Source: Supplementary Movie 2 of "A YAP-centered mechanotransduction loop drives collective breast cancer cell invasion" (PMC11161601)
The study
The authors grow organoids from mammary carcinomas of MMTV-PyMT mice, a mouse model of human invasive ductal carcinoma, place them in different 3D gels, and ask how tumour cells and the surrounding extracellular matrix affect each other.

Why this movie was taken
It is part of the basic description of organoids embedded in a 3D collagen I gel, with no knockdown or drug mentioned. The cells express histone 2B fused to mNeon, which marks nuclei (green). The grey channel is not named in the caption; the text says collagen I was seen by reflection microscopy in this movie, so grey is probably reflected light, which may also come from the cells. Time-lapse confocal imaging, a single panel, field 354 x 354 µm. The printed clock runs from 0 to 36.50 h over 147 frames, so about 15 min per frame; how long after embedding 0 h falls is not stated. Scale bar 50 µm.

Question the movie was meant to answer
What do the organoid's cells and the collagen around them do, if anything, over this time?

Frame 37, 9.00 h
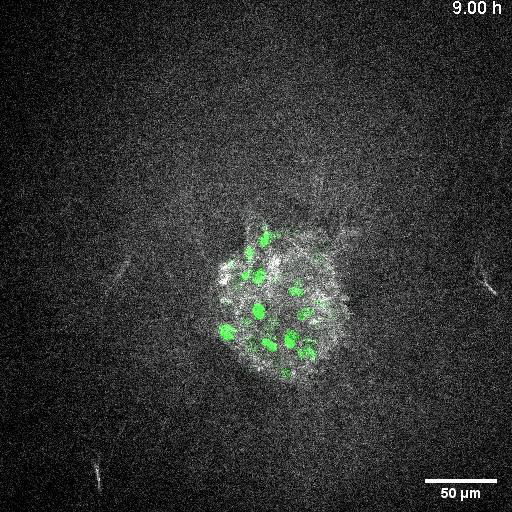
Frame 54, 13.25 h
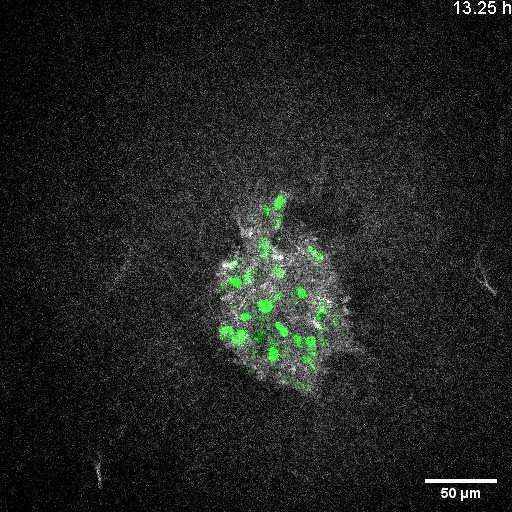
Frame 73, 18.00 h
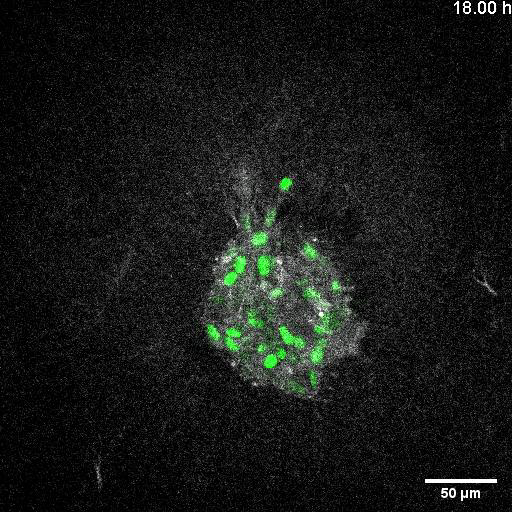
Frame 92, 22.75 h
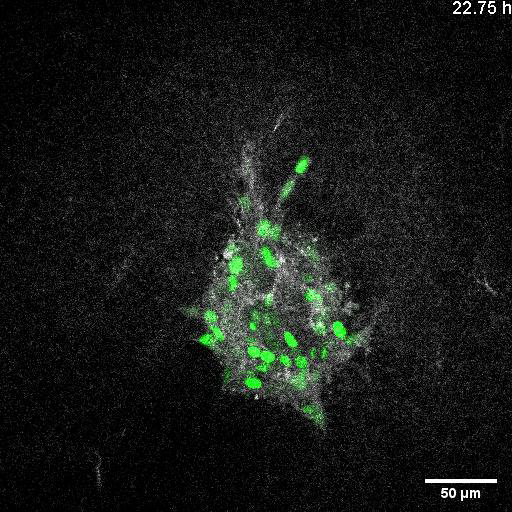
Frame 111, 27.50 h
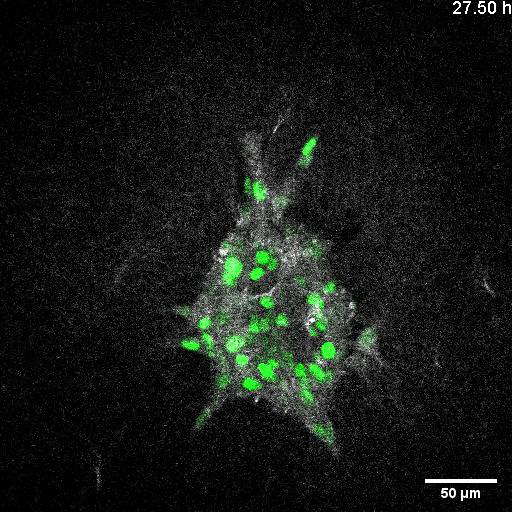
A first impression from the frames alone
Two branches from one base seem to invade in different ways: one led by a nucleus, one by reflective material hours ahead of nuclei. Seen: the right branch has a bright H2B-mNeon nucleus at or near its tip from about 13 h, with almost no reflective structure ahead of it. The left branch is a nucleus-poor fan of radial reflection from about 9 to 18 h. Nuclei enter it only gradually, one reaching its tip fan by about 34 h, and its tip advances more slowly and evenly than the stop-and-go right leader. Inference: the left branch may be a collagen track or long protrusion built first and populated later, while the right is cell-body-led. Both share one base and one gel, so local matrix or cell state may set the mode. Cells just out of plane could fake the nucleus-free stage.

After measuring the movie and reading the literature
One tumour strand shows its nuclei late
Of four strands growing from one breast-tumour organoid, one shows reflective material far ahead of any clearly visible nucleus for about half a day, most likely a cell protrusion or out-of-focus cell gathering collagen, but this single focal plane cannot prove what the material is.

The tests that would settle this, a z-stack and a membrane label, do not exist for this movie. What follows is an order of events in one plane of one organoid.

The first reader saw two strands leave one corner, one led by a nucleus and the other by reflective material. Landmarks are stable and no frames repeat. Applying one rule to four strands, the left reflective front runs 21-45 µm ahead of clearly visible nuclei from 14 h to the end, while the upper-right front stays within -1 to 4 µm of its leader nucleus and the lower-left within 4-11 µm. The lower-right strand is intermediate, up to 24 µm, but its lag at 22-30 h vanishes when faint green is counted. So one strand of four clearly shows the effect. Its tracked nucleus passes successive levels 11-15 h after the reflection.

Parts of the description fail. A dim nucleus is at the left base from about 16.5 h, and fainter green extends farther out, which control blocks almost never show. The left tip is slower but not steadier when fronts are compared with fronts and nuclei with nuclei. At first the future right leader also sits behind the shared fan.

What the band contains is inferred. An out-of-focus nucleus or a long protrusion, with gathered collagen, is favoured: parts of the right neck without nuclei show no green, so green in the left band is more like nuclear light than cytoplasm. Against this, reflection still leads the faint green by 15-22 µm at 14-26 h, though compression may hide weaker signal. Movie 1 is mixed: reflection leads visible nuclei in both strands examined, and the K14 front lies within about 6 µm of the reflective front in 9 of 15 and 5 of 10 sampled frames, lagging or dropping out in the rest. A leader cell can fill the reflective lead; collagen can also run ahead of it. Two lasting modes of invasion are not supported by one clear strand.

The paper reports protrusive K14 leaders and collagen bundling; Fig 3d shows a K14 protrusion tapering beyond the cell body and Fig 5d pointed leaders. I found no timing of nuclei against reflection. Protrusions that precede the nucleus and pull collagen are published, as are stop-and-go tips. The remainder is a lag contrast between neighbours, seen once, and focus may explain much of it.

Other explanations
1. Collagen gathered first and populated later, about 22%. For: streaky early fan without detected green before about 15 h, 15-22 µm lead over faint green, Movie 1 frames where reflection leads K14, and the paper's report of collagen bundling. Against: green inside the band later, body-like texture after about 26 h. Mixtures with the best explanation are likely.
2. Two lasting invasion modes set by matrix or cell state, about 7%. For: clear difference in lag and speed between two neighbours. Against: 1 of 4 strands clearly shows it, an intermediate strand exists, the early fan is shared, and tip variability does not separate them. Cause untested.
3. Imaging artefact other than focus, about 3%: landmarks stable, no duplicated frames.

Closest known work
All opened by keyword passages.
PMC10605924, nearest: cancer spheroid cells send 30-100 µm protrusions into collagen before the nucleus crosses the basement membrane, pulling collagen inward. Differs: human lines, basement membrane, slender 2-4 µm protrusions at about 25 µm/h; here a broad band at about 2 µm/h.
PMC11161601, source: protrusive K14 leaders and collagen bundling in the same organoids; no timing of nuclei.
PMC8115695: back-and-forth tips, leader exchange and collagen cages in human mammary branches; covers stop-and-go.
PMC10760762: K14+ leaders protrude along aligned fibres, more traction; no nucleus timing.
PMC7854660: label-free imaging of collagen deformation and voids near invasive strands; different cells.
Left as new: only the measured lag contrast between neighbouring strands of one organoid.

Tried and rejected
Contiguous-tip measure failed on the dark gap after frame 98; replaced in a check. Fixed-threshold kymograph fronts unreliable before about 18 h. The left-nucleus tracker jumped strands near frame 111 and was restricted in x; a second nucleus may still contaminate frames 103-117. 'Steadier left tip' rejected: it compared a reflective edge with a nucleus. Fixed windows: right and lower-right strands gain nuclei and reflection together, lower-left grey never rises above background there, and a right-flank wedge shows only weak earlier reflection; none counted as a repeat. My earlier Movie 1 lag of 18-25 µm was selective: in the sampled frames with both fronts it runs from 9 to about 49 µm.

